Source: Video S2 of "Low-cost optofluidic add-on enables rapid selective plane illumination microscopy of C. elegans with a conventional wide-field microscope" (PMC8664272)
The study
The authors build a transparent PDMS chip with a built-in cylindrical lens that forms a thin, stationary sheet of 488 nm light across a microchannel. The chip sits on an ordinary inverted fluorescence microscope (20x/0.35 NA air objective), and worms are pumped through the sheet without being immobilised.

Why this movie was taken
It tests a faster flow, about 450 µm/s, with the camera at up to 300 frames per second. The worm is an adult hermaphrodite of strain NW1229, expressing GFP in all neurons; bright signal is GFP. After an opening title card there is a black field with a running clock at the bottom (apparently h:min:s:ms; last reading 00:00:01:972). Each image is a cross-section of the worm, so change over time mainly reflects position along the body. Playback is slower than real time. The imaged area is stated as about 100 x 100 µm; worms are about 50 µm wide and 1 mm long. No scale bar is visible in the frames checked.

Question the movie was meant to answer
At this faster flow, what GFP signal can be seen in successive cross-sections, and where does it lie in each?

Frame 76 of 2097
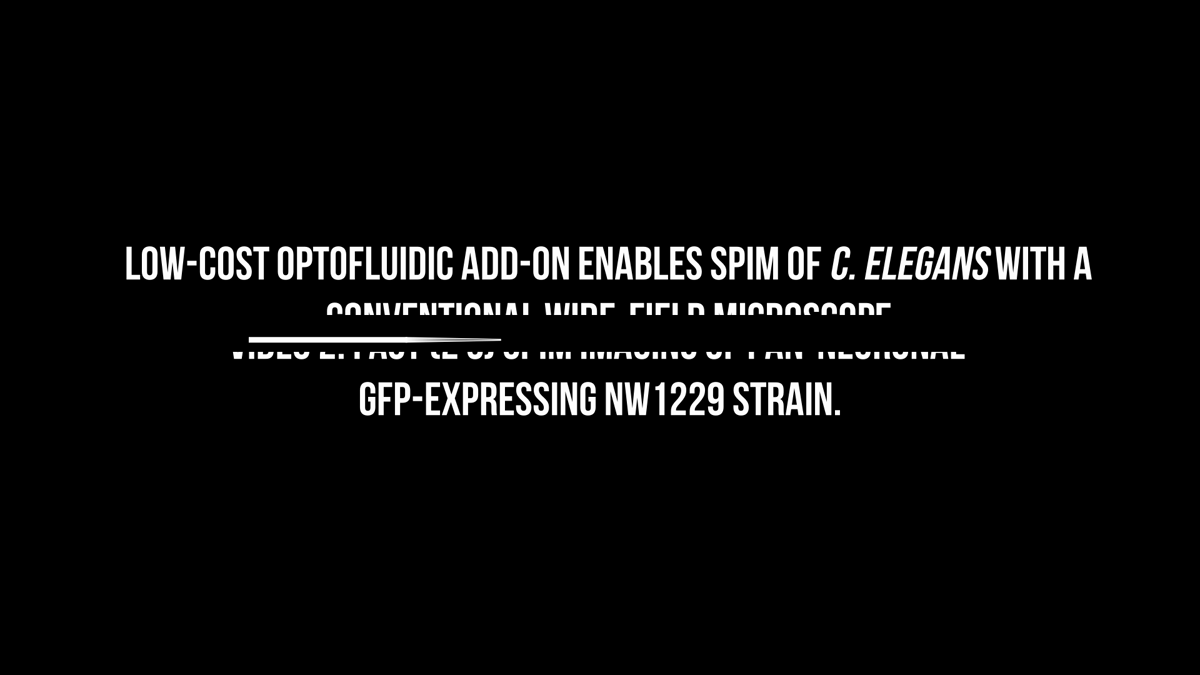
The animal is an adult *C. elegans* hermaphrodite, whose 302 neurons are packed very unevenly along the body. In known anatomy, most cell bodies sit in the head ganglia around the nerve ring, the neuropil that encircles the pharynx, with a smaller cluster in the tail. Between them, motor neuron cell bodies line the ventral nerve cord; their commissures climb the body wall to a dorsal cord made mostly of processes, while a few neurons and thin tracts run laterally. NW1229 labels this system with cytoplasmic GFP from a pan-neuronal promoter, so signal should report where neurons lie rather than when they fire. Gut granules autofluoresce under 488 nm light and could add non-neuronal signal mid-body.

As flow carries the worm through the sheet, body position becomes time. At 450 µm/s, a 1 mm animal needs about 2.2 s, and 300 frames per second would give a section roughly every 1.5 µm. I would expect dense signal at the head, one or two small spots marking the cords along the trunk, and a compact group in the tail.

No worm is in view yet: this frame is only the title card, naming the strain, so it says nothing about the neurons.

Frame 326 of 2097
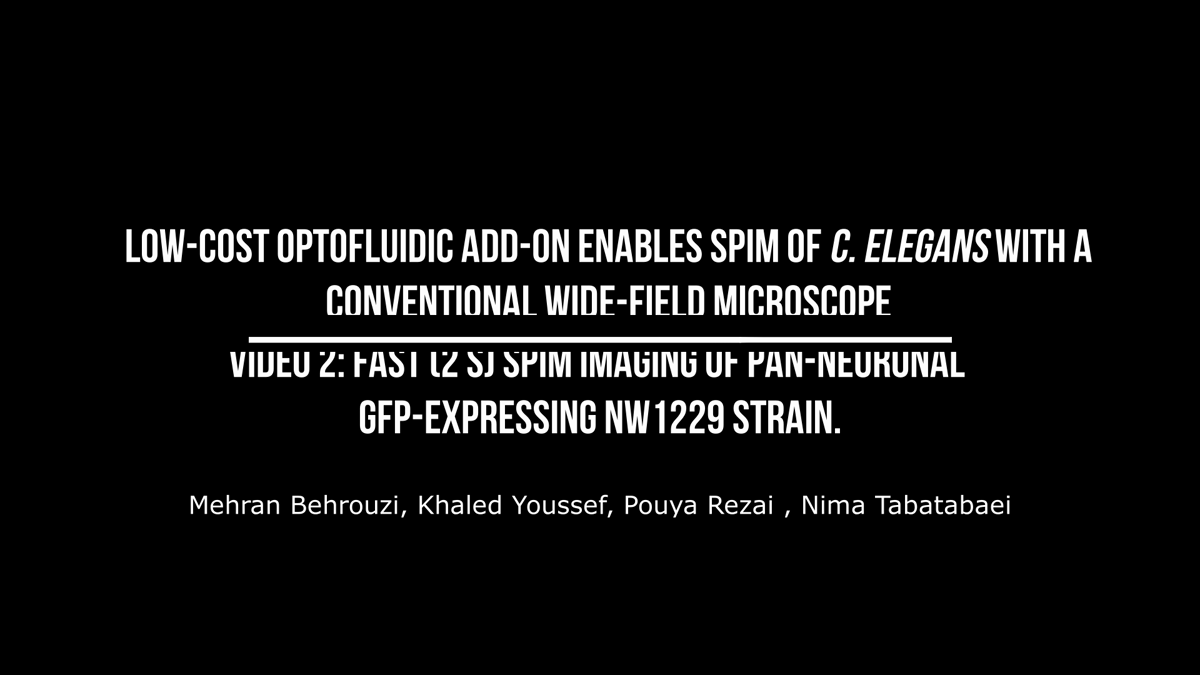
No animal has entered the light sheet yet; the title card is still up, so these frames say nothing about where the neurons lie. The card does give the transit time as 2 s, close to my earlier estimate of about 2.2 s for a 1 mm adult.

That time matters for reading the sections to come. GFP synthesis and turnover take minutes to hours, so the reporter level in any neuron is effectively fixed during one pass. A change in signal should then mean that a different part of the nervous system has reached the sheet. Muscle works much faster: in other work, adults swimming freely in liquid bend about twice a second. This worm is not immobilised, so it could bend or roll during its passage, though the channel probably limits this. A cord that shifts sideways between sections may therefore reflect posture rather than anatomy.

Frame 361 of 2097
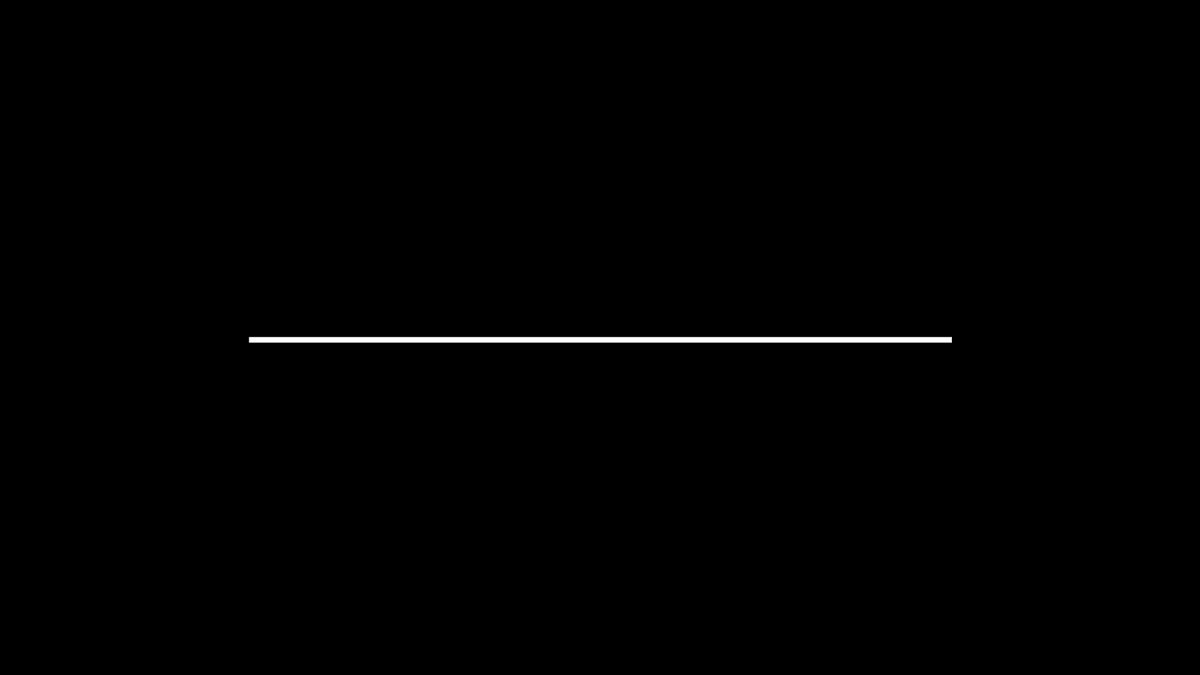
The worm has still not reached the light sheet. The title text has only cleared away, and the remaining line belongs to that card rather than to GFP, so the black field says nothing about the neurons and cannot serve as a background level for later sections.

Nothing so far shows whether the head or tail will enter first, and that order decides how time maps onto anatomy. The nervous system itself should help settle it: in known anatomy, the head ganglia surround the pharynx, so a head section should show many neurons around a darker centre, spanning roughly the first 150 µm, or about a third of a second at this flow. The tail ganglia hold far fewer neurons in a tapering body, so they should probably give a smaller, briefer cluster.

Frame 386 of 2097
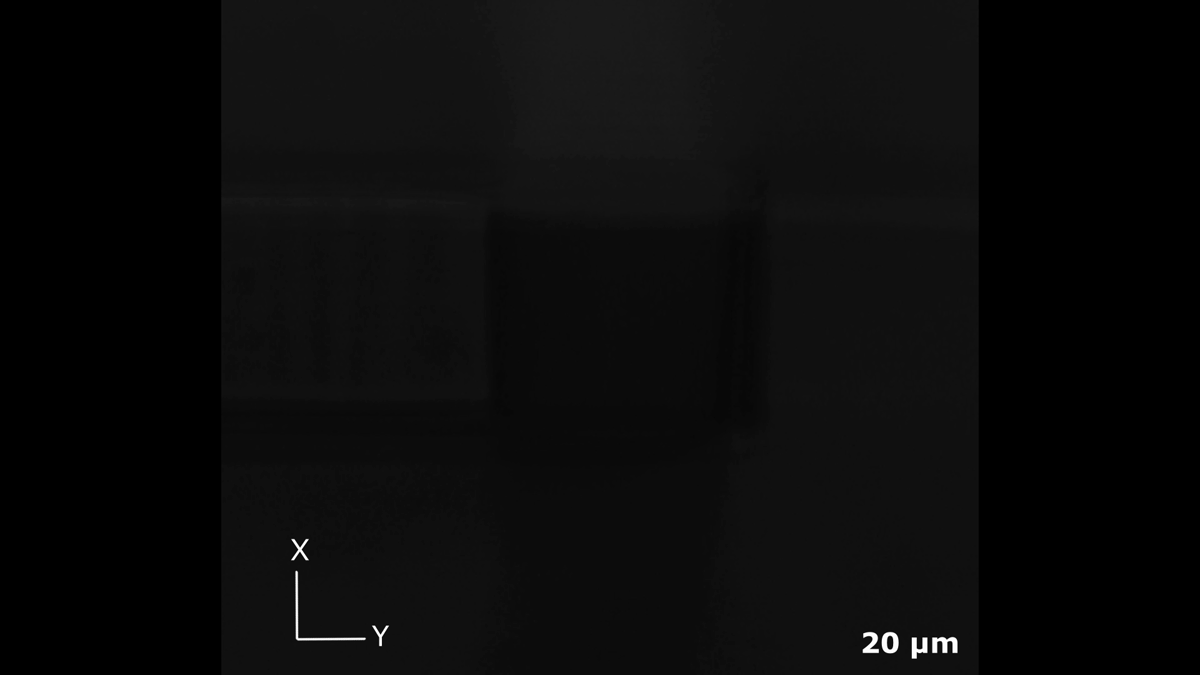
The worm is still not in the light sheet. No neuron-like spot appears, and the dim, straight-edged compartment that has come into view is probably the fluid-filled channel in cross-section, waiting for the animal, with faint background from the chip around it. The whole scene brightens together without anything moving, which fits a video fade-in rather than GFP arriving, so this level is not yet a safe baseline for judging weak neuronal signal.

The dark interior is useful all the same: labelled cell bodies and cords should stand out against it once the worm enters, whereas glow fixed outside its walls is unlikely to be neuronal. The walls would also limit how far the animal can bend or drift sideways, though it could still roll about its long axis and carry its nerve cords to new positions. The 20 µm label has no visible bar, so I cannot yet say how tightly the roughly 50 µm body will fit.

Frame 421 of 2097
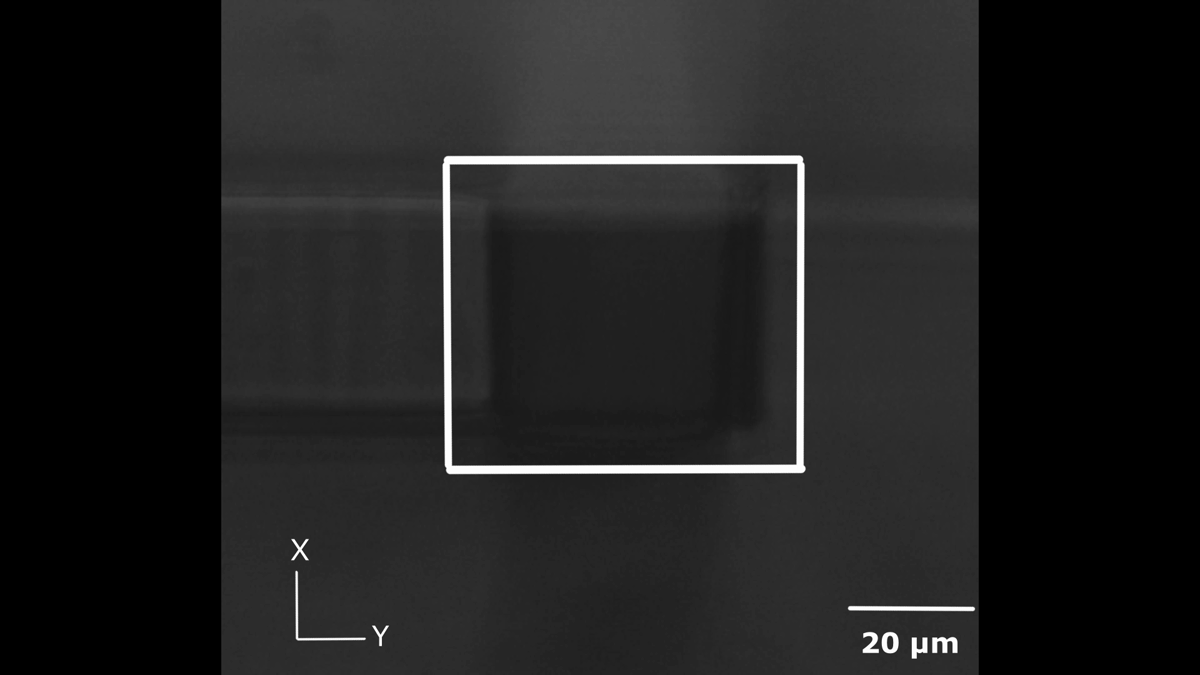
The worm has still not entered, and no neuron-like spot appears. The whole scene, channel interior included, keeps brightening together, which still fits a fade-in rather than GFP arriving.

The 20 µm bar now appears, so I can estimate the fit I left open. By this bar the dark compartment is roughly 40 µm wide and 35 µm high, and the added frame, probably marking the region to be followed, is about 57 by 49 µm. Absolute sizes are uncertain, though: the paper's slower movie shows the same view at the same magnification with a 20 µm bar only about two-thirds as long, which would make everything about 1.5 times larger. By the first scale an adult about 50 µm wide would be squeezed at mid-body; by the second it would fit with a little room to spare. A worm can be squeezed this way because its flexible cuticle encloses pressurised fluid and soft tissue.

Either way, large bends at the sheet seem unlikely, and rolling may be harder than I suggested. If the compartment is the channel, the nerve cords, just beneath the epidermis, should appear close to the walls, while the tapering head and tail would have more room to shift.

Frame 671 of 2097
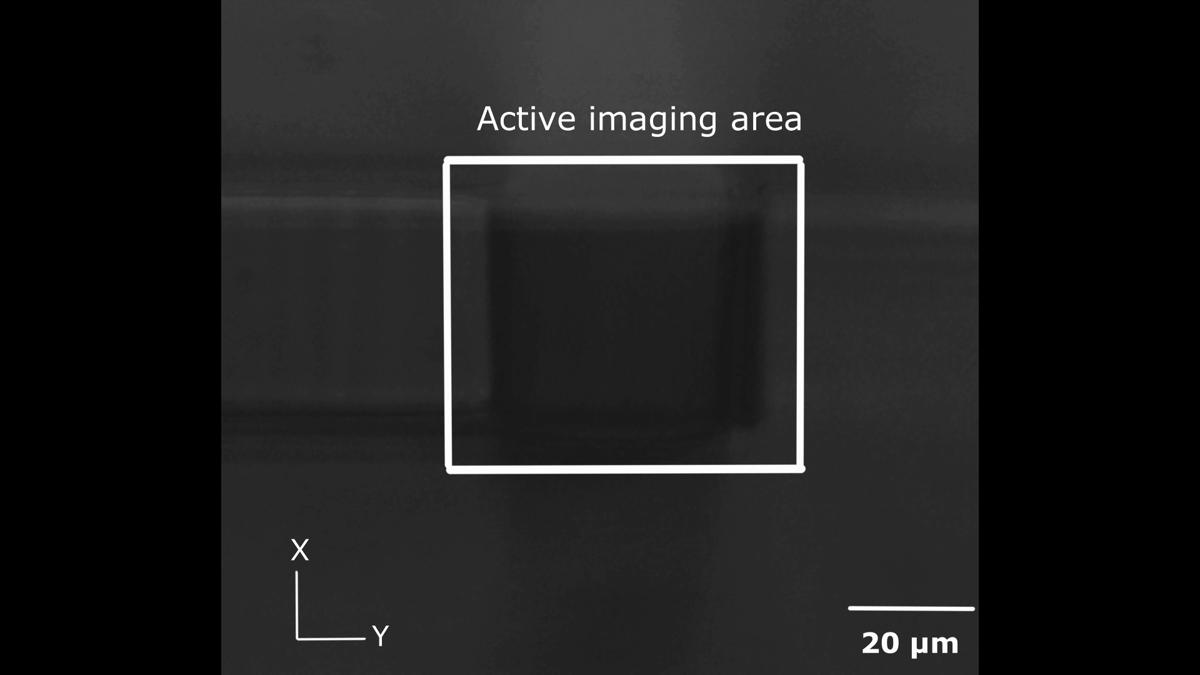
The worm is still absent: no neuron-like spot appears and the channel interior stays evenly dark. The scene has stopped brightening, which supports the fade-in reading. It may be a held still, so it shows only that no labelled tissue is present, not how steady the background is during flow.

The new label confirms that the frame marks the active imaging area, and it encloses the whole dark compartment. If that compartment is the channel, every section of the animal should be captured from body wall to body wall, with the ventral and dorsal cords both inside the frame. A cord missing from a later section would then more likely mean that its thin processes are too dim, or blurred by tissue, than that it lies out of view. The dorsal cord is the likelier to be lost, since in known anatomy it consists mostly of processes, whereas the ventral cord also carries larger, GFP-filled cell bodies.

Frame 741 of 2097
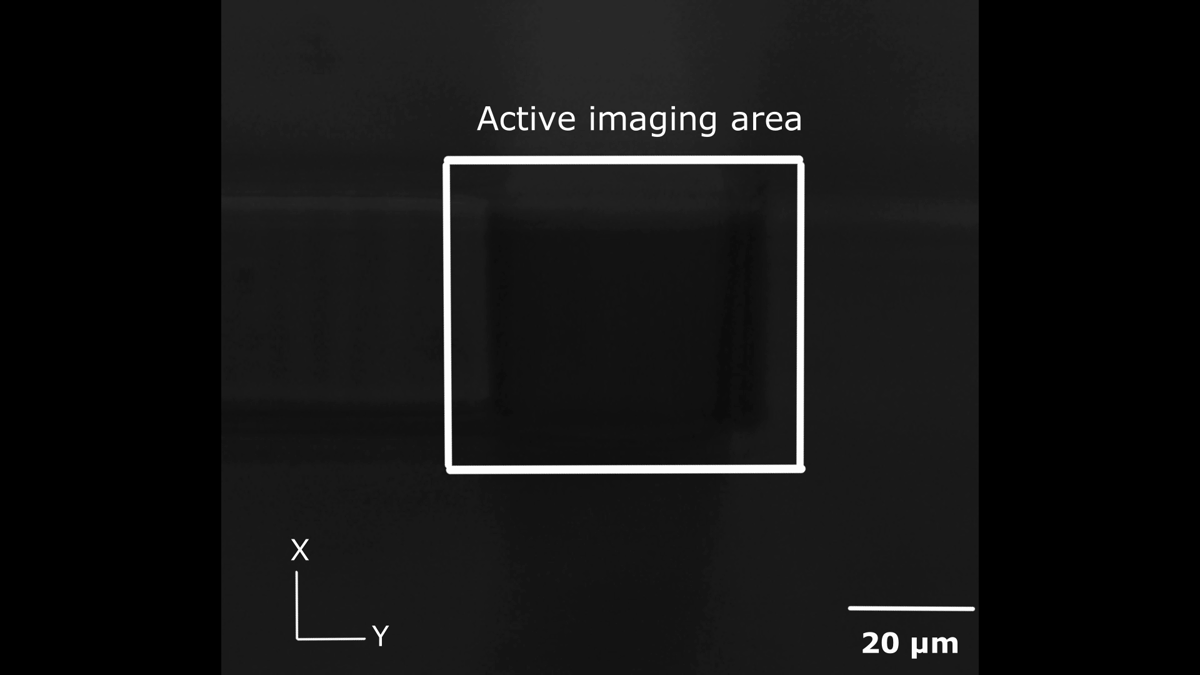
The worm is still absent: no neuron-like spot crosses the channel while the scene darkens steadily. Channel, walls and surroundings all dim together while the overlaid labels stay bright, which fits a video fade-out better than bleaching or any change in neuronal GFP. The lower level therefore shouldn't be used as a background for weak signal.

If the walls stay invisible once the worm appears, its anatomy will have to be read from the neurons alone. Muscle, gonad and cuticle carry no GFP in this strain, so the body outline may be hard to see, and a dark area could be either unlabelled tissue or empty fluid. Two separated spots at opposite edges of a section would suggest the ventral and dorsal cords, and their spacing would give a rough body diameter. A single spot would be ambiguous, though it would more likely be the ventral cord, with its larger cell bodies.

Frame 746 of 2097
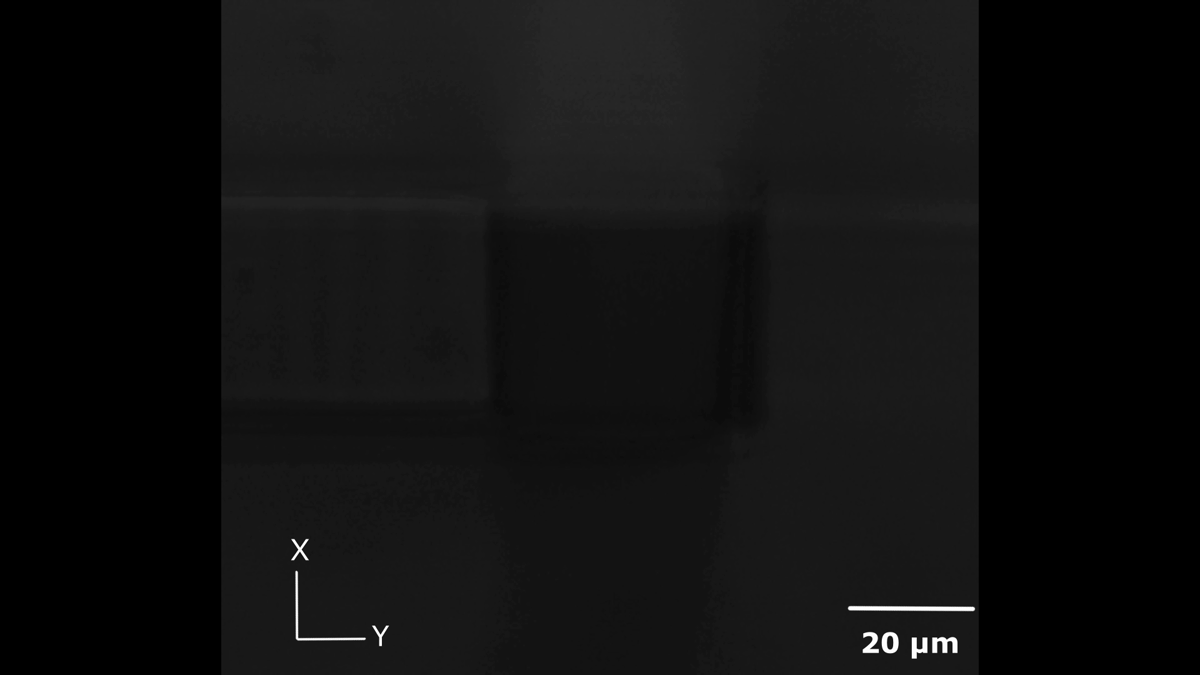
The worm is still not in the sheet: the channel interior stays evenly dark, with no neuron-like spot, so these frames add nothing on where the neurons lie. Only the outline and label marking the imaging area have gone, and no running clock has appeared, so the roughly 2 s transit has probably not begun.

The scene keeps losing brightness at the same steady rate, channel and surroundings together, which supports the fade-out reading and again rules out using this level as a background for weak GFP. The channel walls remain faintly visible for now. If they stayed so, they would give the neurons a fixed reference: a nerve cord, just beneath the epidermis of a tightly fitting animal, should lie close to a wall, whereas head neurons around the pharynx should reach further inward.

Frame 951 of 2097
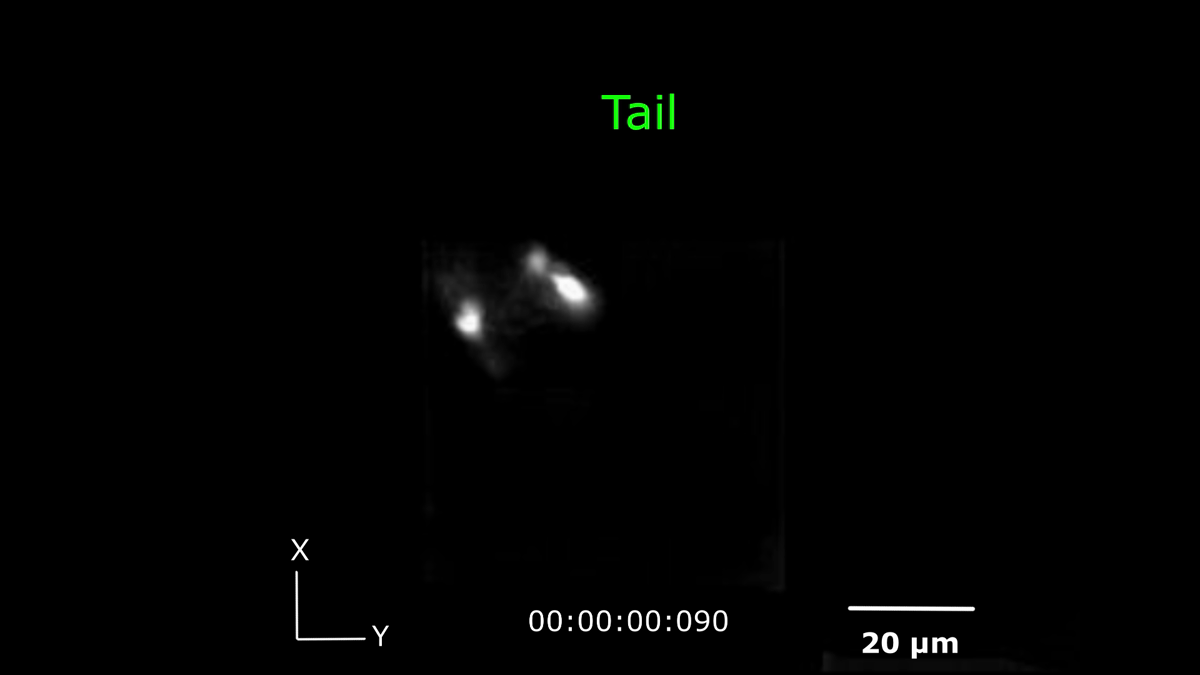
The worm is entering tail first, as the label says, and its posterior neurons have reached the sheet one after another. The field is empty at 31 ms apart from background, a faint smear appears in one corner from about 40 ms, a first distinct GFP focus at 65 ms and a second group from 73 ms; by 81-90 ms there are two bright foci about 17 µm apart, a smaller one beside the larger, and weak haze between and around them. At 450 µm/s the first focus to the brightest section covers only about 11 µm of body, so this abrupt change is anatomy arriving, not expression.

In known anatomy, tail neurons cluster around the rectum in paired lumbar ganglia, a dorsorectal ganglion and a ventral preanal ganglion. The two foci could be left and right lumbar groups, but with no visible body outline a dorsal-ventral pair is possible too. The haze may be processes or out-of-focus light.

The signal sits in one corner, where a narrow tail has room to shift. One focus lies outside the earlier dark compartment, so my tight-fit and full-capture estimates are unsafe.

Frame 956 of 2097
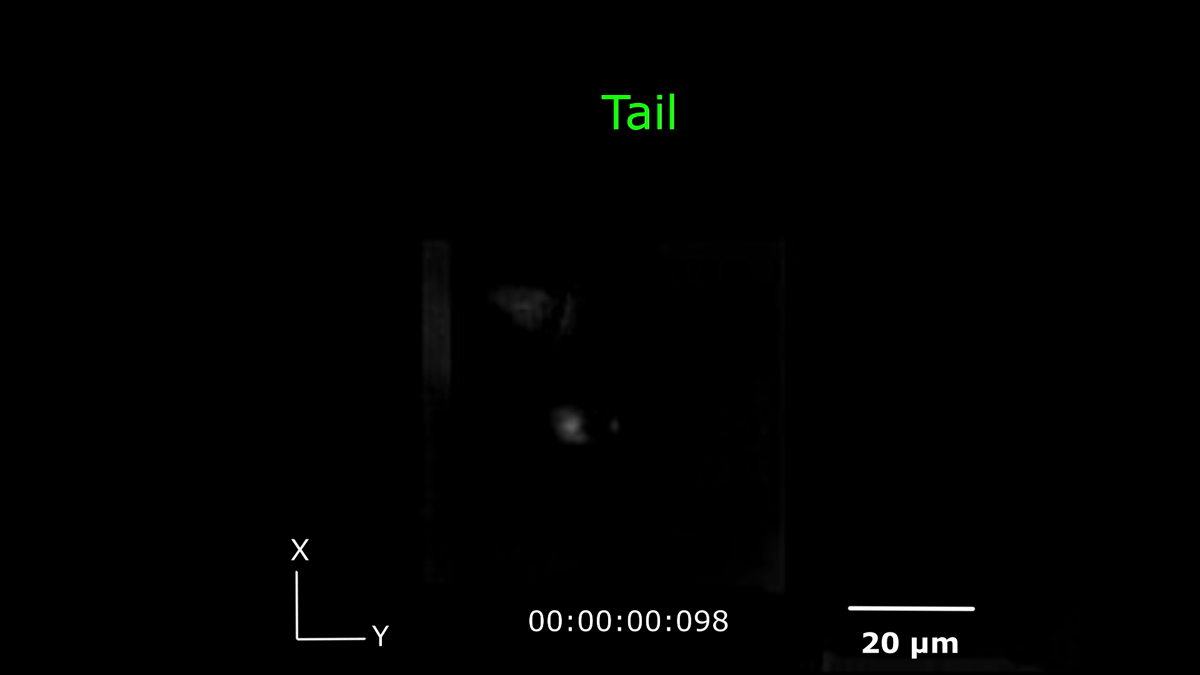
The worm's brightest tail cell bodies have left the sheet, and what it now cuts is probably thin processes or the edges of cells. At 450 µm/s, 8 ms carries the tail about 3.6 µm, roughly the diameter of one small neuron, so a few bright cells can pass out within two or three camera images. Both strong foci are gone. In their place are a faint wedge with a thin streak between their former positions, and a dim spot about 20 µm away with a tiny dot beside it.

The two foci fading together weakly supports paired neurons at one body level, such as the lumbar ganglia. The dim spot could be the preanal ganglion or a ventral tract, but nothing here fixes ventral. If it were instead one of the earlier cells displaced, it would have moved sideways at over 2 mm/s, too fast for ordinary swimming; only a flow-driven flick or roll of the loosely held tail seems plausible.

